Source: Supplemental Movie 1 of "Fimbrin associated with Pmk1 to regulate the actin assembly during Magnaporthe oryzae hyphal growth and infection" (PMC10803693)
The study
The authors study MoFim1 and the MAP kinase Pmk1 in M. oryzae. They use protein interaction and phosphorylation assays, gene deletion mutants, and live imaging of hyphae (the tube-like cells of the fungus) to ask how MoFim1 is regulated and what this means for actin, growth and infection.

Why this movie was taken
It is the wild-type reference for where MoFim1 is found in a living vegetative hypha; a companion movie films the same marker in a strain lacking PMK1. MoFim1 fused to GFP (green) is expressed from its own native promoter in the wild-type strain. Single panel, one hypha with its tip towards the right, imaged on a confocal microscope with an Airyscan detector. The clock at top right (min:s) runs from 0 to about 1 min 33 s over 50 frames, about 1.9 s apart if evenly spaced. Scale bar 2 µm according to the caption.

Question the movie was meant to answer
Where is MoFim1-GFP in a growing wild-type hypha, and does its distribution change over time?

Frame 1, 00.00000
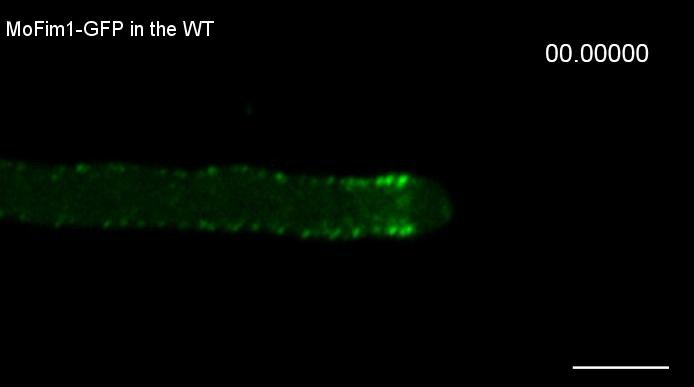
A rice blast hypha grows only at its tip: secretory vesicles deliver membrane and wall-building enzymes to the apex while turgor pushes the soft new wall outward. In filamentous fungi, a ring of actin patches just behind the apex, the subapical collar, takes up excess membrane and polarity proteins by endocytosis so they can be recycled to the tip. Fimbrin crosslinks the short, branched filaments of each patch, stiffening the network that helps pull the membrane inward against turgor; in Aspergillus nidulans it stays in a patch for about 13 seconds (PMC12422587). In rice blast, earlier work found MoFim1 with actin in this collar, but also along actin bundles and, in fast-growing hyphae, at the Spitzenkörper, the tip's vesicle supply centre (PMC7098657). MoFim1-GFP should therefore report patches first, with a possible second pool at the apex, and this wild-type hypha sets the baseline for asking whether Pmk1 controls where fimbrin goes.

At the start, the hypha is clearly polarized. MoFim1 is concentrated in bright cortical spots on both flanks just behind the dome, as expected for a collar cut in optical section. Dimmer patches dot the cortex further back, probably sites of lower endocytic activity, and a faint cytoplasmic haze suggests a soluble pool. The apex holds only a weak rim of MoFim1, with no bright Spitzenkörper-like spot. This layout suggests a growing tip, but one frame cannot show elongation or patch turnover.

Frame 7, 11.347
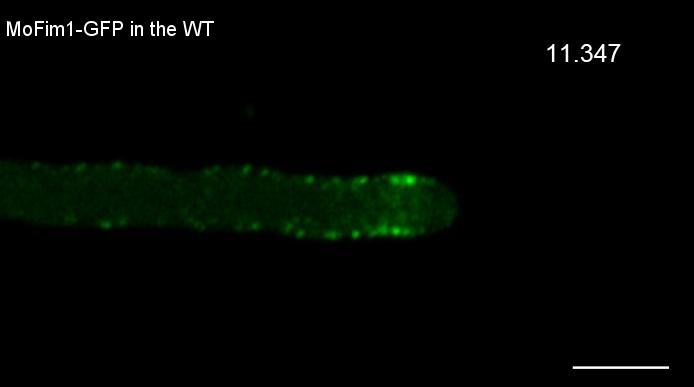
The hypha is elongating, and its endocytic collar is being rebuilt as it goes. The apex advances by about 0.1 µm on the captioned scale, in small steps, while a faint speck outside the cell stays put, so this is growth rather than stage drift. That supports the earlier guess of an active tip.

MoFim1 keeps its overall layout while the individual patches change. Along the shank, some cortical spots fade and others appear within these 11 seconds, consistent with actin patches assembling and dispersing, though patches moving out of the optical section would look similar. In the collar, the two flanks differ. On one, the foremost bright spot dims by 2 s and MoFim1 then builds up about 0.15 µm further forward, the brightest site by 11 s, with weaker signal reaching closer to the dome. On the other, the bright cluster does not advance and spreads slightly rearward. Probably new patches form at the front of one flank as the apex moves away, although patches can also drift short distances along the cortex late in their life, as in A. nidulans (PMC12422587). The apical rim stays weak apart from a small spot near 7.6 s, so MoFim1 shows no lasting build-up at the growth site.

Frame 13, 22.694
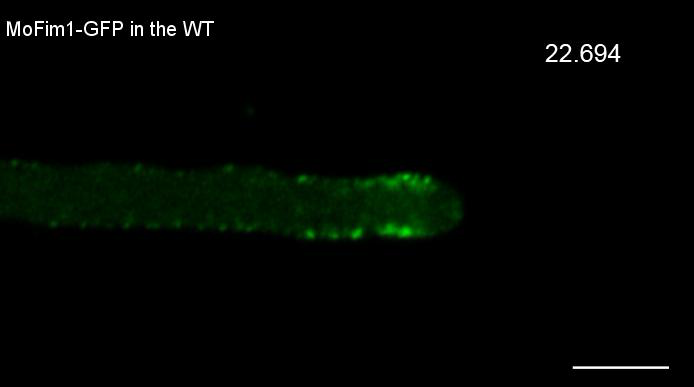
The hypha keeps elongating, and its endocytic collar follows the tip by turning over patches rather than sliding forward as a fixed structure. The apex gains roughly another 0.1 µm on the captioned scale, about the same pace as before. On one flank, separate MoFim1 spots appear at the collar's front edge and strengthen, carrying the bright zone forward; the opposite flank stays nearly in place. This uneven advance supports the earlier guess that new patches form at the front, with each side renewing on its own schedule.

Just behind the collar, one cortical patch gathers MoFim1, peaks at about 17–19 s and is dimmer by 22.7 s. That rise and fall while neighbours persist fits fimbrin joining an actin network and leaving as it disassembles, though a slight shift in depth could contribute.

The faint MoFim1 band between the flanks is probably out-of-focus collar patches on the cell's near or far surface, as expected for a ring.

The apex also changes: from 15 s a small MoFim1 spot forms just inside the tip, about twice the cytoplasmic level, and persists weakly. It may be fimbrin on Spitzenkörper actin, where MoFim1 has been seen before in this fungus (PMC7098657), but it is far dimmer than the collar.

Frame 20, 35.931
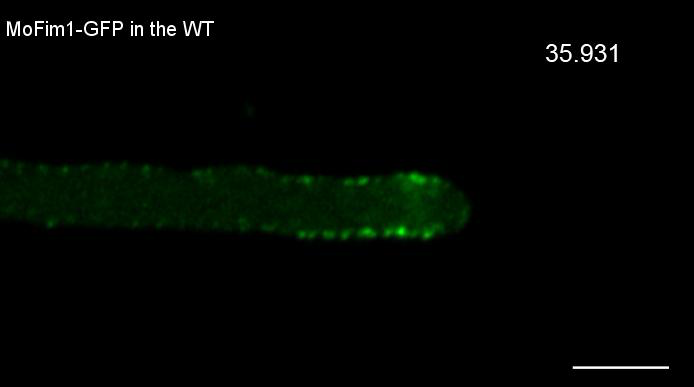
The hypha's endocytic collar is moving forward by gaining patches at its front while its rear thins out, so it keeps pace with a tip that advances roughly 0.15 µm on the captioned scale, at much the same pace as before.

The flank that lagged earlier now catches up. Its compact MoFim1 cluster breaks into separate spots, and from about 30 s new spots appear ahead of it, nearer the dome. On the opposite flank, the continuous rear of the collar breaks up, leaving a detached pair of patches behind a shorter bright zone that now reaches further forward. This supports the idea that each side renews on its own schedule. Fimbrin probably leaves disassembling actin networks and joins new ones from the soluble pool, though changes in focus could alter individual spots.

The faint MoFim1 band between the flanks moves forward with them, strengthening the case that it is the out-of-focus part of a ring.

At the apex, MoFim1 is clearly raised for several frames. The spot inside the tip reaches about 2.4 times the cytoplasmic level near 26-30 s, then fades by 36 s. The dome does not taper and the tip does not visibly speed up while it is strong, so this apical pool, probably Spitzenkörper-associated actin, comes and goes without an obvious change in growth.

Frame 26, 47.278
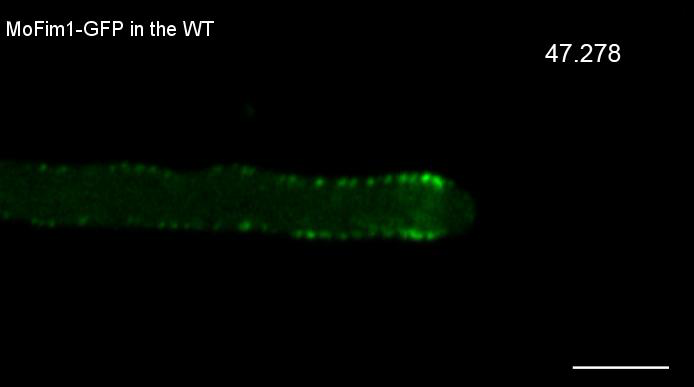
The hypha's endocytic collar renews toward its front on both flanks, while fimbrin all but disappears from the apex. The apex gains only about another 0.1 µm on the captioned scale, so the collar has reorganized by patch turnover rather than being carried along by growth.

On one flank, a broad MoFim1 cluster resolves into a row of patches by about 42 s. The foremost patches then brighten while holding nearly the same place on the cortex, as expected if fimbrin is recruited to actin networks assembling there, so this side is now strongest right at its front. On the other flank, the brightest patch, which had persisted since the low 20s of seconds, dims from about 40 s, and a compact cluster stands out just ahead of its site by 45–47 s, still a little behind the front of its partner. Its long duration may hide several patches succeeding one another at one site.

The faint band joining the flanks still tracks them, supporting the ring interpretation. The apical spot seen earlier is gone: by about 42 s MoFim1 at the tip has dropped nearly to the cytoplasmic level and stays there, yet the tip continues to grow. Fimbrin at the apex is therefore intermittent, whereas the collar is not.

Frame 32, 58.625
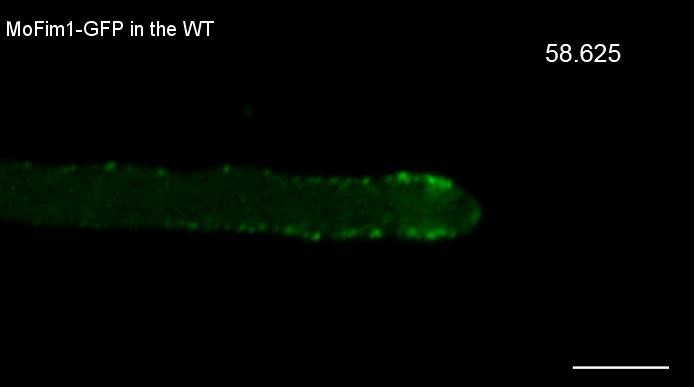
The hypha keeps extending, about 0.15 µm on the captioned scale, while its endocytic collar moves from a few dominant patches to a more spread-out set reaching further forward. On one flank, two very bright MoFim1 patches dim and merge into a broader cluster from about 53 s, as weaker signal appears ahead of them along the shoulder of the dome. There a small patch is found closer to the apex in each frame, about 0.15 µm per step from 53 to 56.7 s, and is gone by 58.6 s. This could be one patch moving tipward before it disperses, as patches in A. nidulans make short late movements in either direction (PMC12422587), or a succession of brief new ones; two seconds between frames cannot separate them. The opposite cluster is strongest around 53–55 s, then fades and extends forward. Fimbrin is probably leaving older actin networks and joining newer ones nearer the tip.

MoFim1 returns to the apex from about 55 s, roughly doubling relative to the cytoplasm by 58.6 s, as the dome becomes slightly more tapered. Together with the earlier episode near 30 s, this suggests a repeatedly assembled fimbrin-bound actin pool at the growth site, possibly the Spitzenkörper, although a small change in focal plane remains possible. It stays weaker than the collar, so the main pattern holds.

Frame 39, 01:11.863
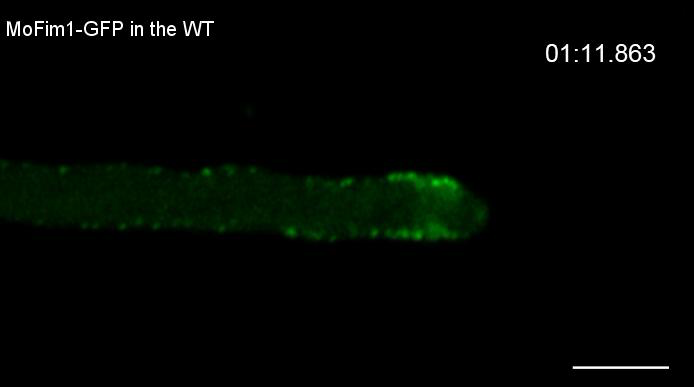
The hypha extends about another 0.12 µm on the captioned scale, and its endocytic collar keeps position by exchanging patches. On one flank, a rear-collar patch already emerging at 58.6 s gathers MoFim1 abruptly, is brightest at 1:00-1:02 and has dimmed by 1:08 without moving appreciably forward. Patches ahead of it brighten next, peaking at 1:06-1:08, and by 1:10 that flank carries a nearly continuous row. This handover fits fimbrin leaving an actin network as it disassembles while neighbouring networks recruit it.

The band between the flanks becomes slightly clearer and has moved forward with the tip, in line with the collar's front half, as expected if patches also renew on the cell's near or far surface; a slight focus change could add to this. Behind the collar, a brighter patch appears on the other flank by 1:10, so turnover continues along the shank too.

The apical MoFim1 rise is temporary again: it peaks as a small spot at 1:00, about three times the cytoplasmic level and the strongest of the movie so far, then weakens by 1:08 while the tip keeps advancing. Growth therefore does not require a sustained fimbrin build-up there, at least over tens of seconds.

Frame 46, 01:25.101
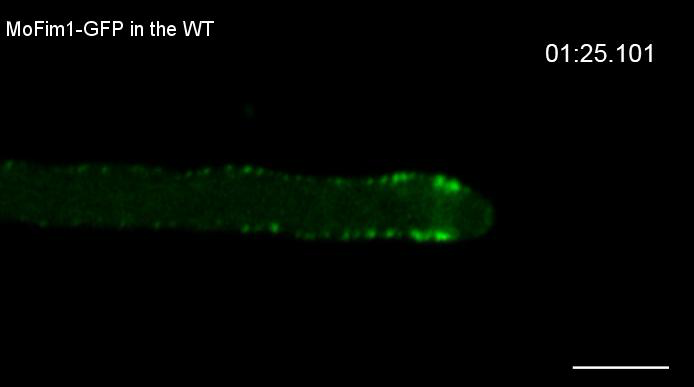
The hypha's endocytic collar condenses toward its front, concentrating fimbrin into two opposed clusters while the tip grows about another 0.1 µm on the captioned scale. On one flank, the nearly continuous row of MoFim1 patches splits. Its foremost patches brighten from about 1:13, a gap opens behind them by 1:19, and the rear group then dims. This front cluster barely moves along the cortex, so fimbrin is probably recruited there while actin networks behind it disassemble, rather than being carried forward. On the other flank, a spread-out row gives way to a compact front cluster trailed by separate, weaker patches; here the brightest site shifts about 0.2 µm forward between 1:19 and 1:23, most simply because one patch fades as another strengthens ahead of it.

The faint band between the flanks persists, aligned with these clusters, again as expected for a ring. The collar's front hardly advances, so its distance from the apex grows by about 0.1 µm and the tip briefly outruns it, fitting stepwise renewal.

Along the shank, patches fade and others appear, though focus shifts could contribute. The dome is rounder again and the apical MoFim1 has fallen back to a thin rim, so growth and the main fimbrin pool remain spatially separate.

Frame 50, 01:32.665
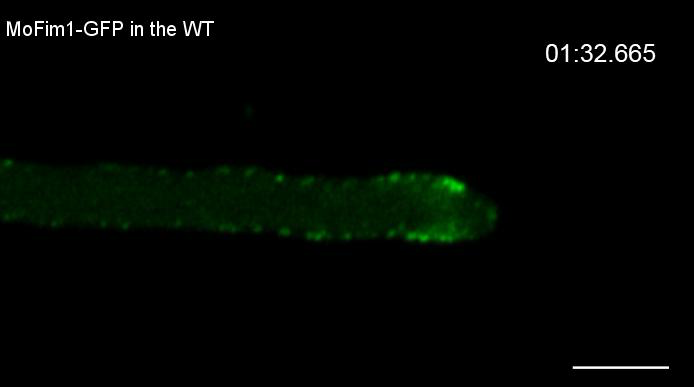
The hypha's endocytic collar renews unevenly in these last seconds, while the tip gains a little under 0.1 µm on the captioned scale. On one flank, the two-lobed front cluster merges into a single compact MoFim1 zone slightly further along the shoulder, and the elongated patch behind it resolves into separate spots by 1:30. On the other, the brightest front patch fades by about 1:29 into a row of smaller ones. Fimbrin is probably passing from disassembling actin networks to newer ones. The glow spreading inward beside this row is probably out-of-focus collar patches rather than released fimbrin.

Apical MoFim1 strengthens once more from about 1:29, first as small spots along the rim and then as a spot at the tip in the last frame, as the dome tapers again. It resembles the start of the earlier apical episodes, but the movie ends before it can be followed. Over the movie, wild-type MoFim1 keeps a stable subapical zone built from short-lived patches, with a weaker apical pool that comes and goes.

One caution on distances: the captioned scale makes this hypha only about 1.3 µm wide, which seems thin for this fungus. The resulting growth rate, about 0.6 µm per minute, is nevertheless close to the 0.79 µm per minute reported for wild-type hyphae (PMC7098657), so growth alone gives no reason to reject the scale.

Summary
The hypha grows by adding membrane and wall at its apex, while a subapical collar of actin patches retrieves excess membrane and polarity proteins by endocytosis. Fimbrin crosslinks the actin in such patches, and in rice blast MoFim1 was found earlier with actin in this collar and at the Spitzenkörper (PMC7098657), so it probably marks the collar here.

Between 0 and 1:33 the tip advances nearly 1 µm on the captioned scale, about 0.6 µm per minute, close to the 0.79 reported for wild-type hyphae (PMC7098657). The collar's front follows roughly 0.6-1.0 µm behind, closer on one flank than the other. Most MoFim1 patches brighten and fade with little movement along the cortex: one just behind the collar peaks at 17-19 s, another in the rear collar at 1:00-1:02. New patches ahead carry the collar forward, first mainly on one flank (by 23 s), then on the other (from 30 s). By 47 s one flank is strongest at its front and the other just behind; they spread out, condense again by 1:25, then renew unevenly. Weaker patches come and go along the shank. MoFim1 at the apex is intermittent: raised from 15 s and strongest near 26-30 s, almost absent at 42-51 s, highest near 1:00, low again by 1:16-1:21, and rising at the end. Growth continues throughout.

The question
In this growing wild-type hypha, MoFim1-GFP is concentrated in cortical patches forming a subapical collar, with dimmer patches along the shank, a faint cytoplasmic pool and a weaker apical spot or rim that comes and goes. The overall pattern is stable, and the collar advances with the tip, but its individual patches change within seconds. The frames at 0, 30.3, 47.3, 1:00.5, 1:11.9 and 1:32.7 show this.

The movie answers clearly for this cell over 93 seconds. It answers only partly for mechanism: there is no actin, endocytic or Spitzenkörper marker, one optical plane cannot exclude patches changing depth, and it cannot by itself show any role for Pmk1.

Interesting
1. Apical MoFim1 recurs in episodes roughly 30 s apart. It does not follow tip speed or the sharpness of the rest of the cell, which argues against pulsed growth or overall refocusing, though the apex alone could tilt through the focal plane. A dome taper accompanies the episodes at 1:00 and 1:32 but not the one near 30 s. Fimbrin on Spitzenkörper actin is a candidate, since MoFim1 has been seen there; fimbrin in A. nidulans is absent from that structure (PMC12422587), so the fungi may differ. Confidence is moderate for the episodes, low for the identity. Test with fast z-stacks, Lifeact and FM4-64.

2. The flanks renew out of step, yet the collar stays close behind the apex on both. Local patch formation may follow a shared tip-derived cue, such as membrane delivery; in Neurospora, exocytosis is proposed to displace endocytosis from the apex to form the collar (PMC12387980). The asynchrony is fairly secure, the cue speculative. Track patches around the whole ring and briefly inhibit secretion.

3. A small patch ahead of the collar appears nearer the apex in each frame from 53 to 56.7 s, then vanishes. It could be one patch moving tipward before dispersing, or successive brief ones. Confidence is low. Film at several frames per second with an endocytic coat marker.

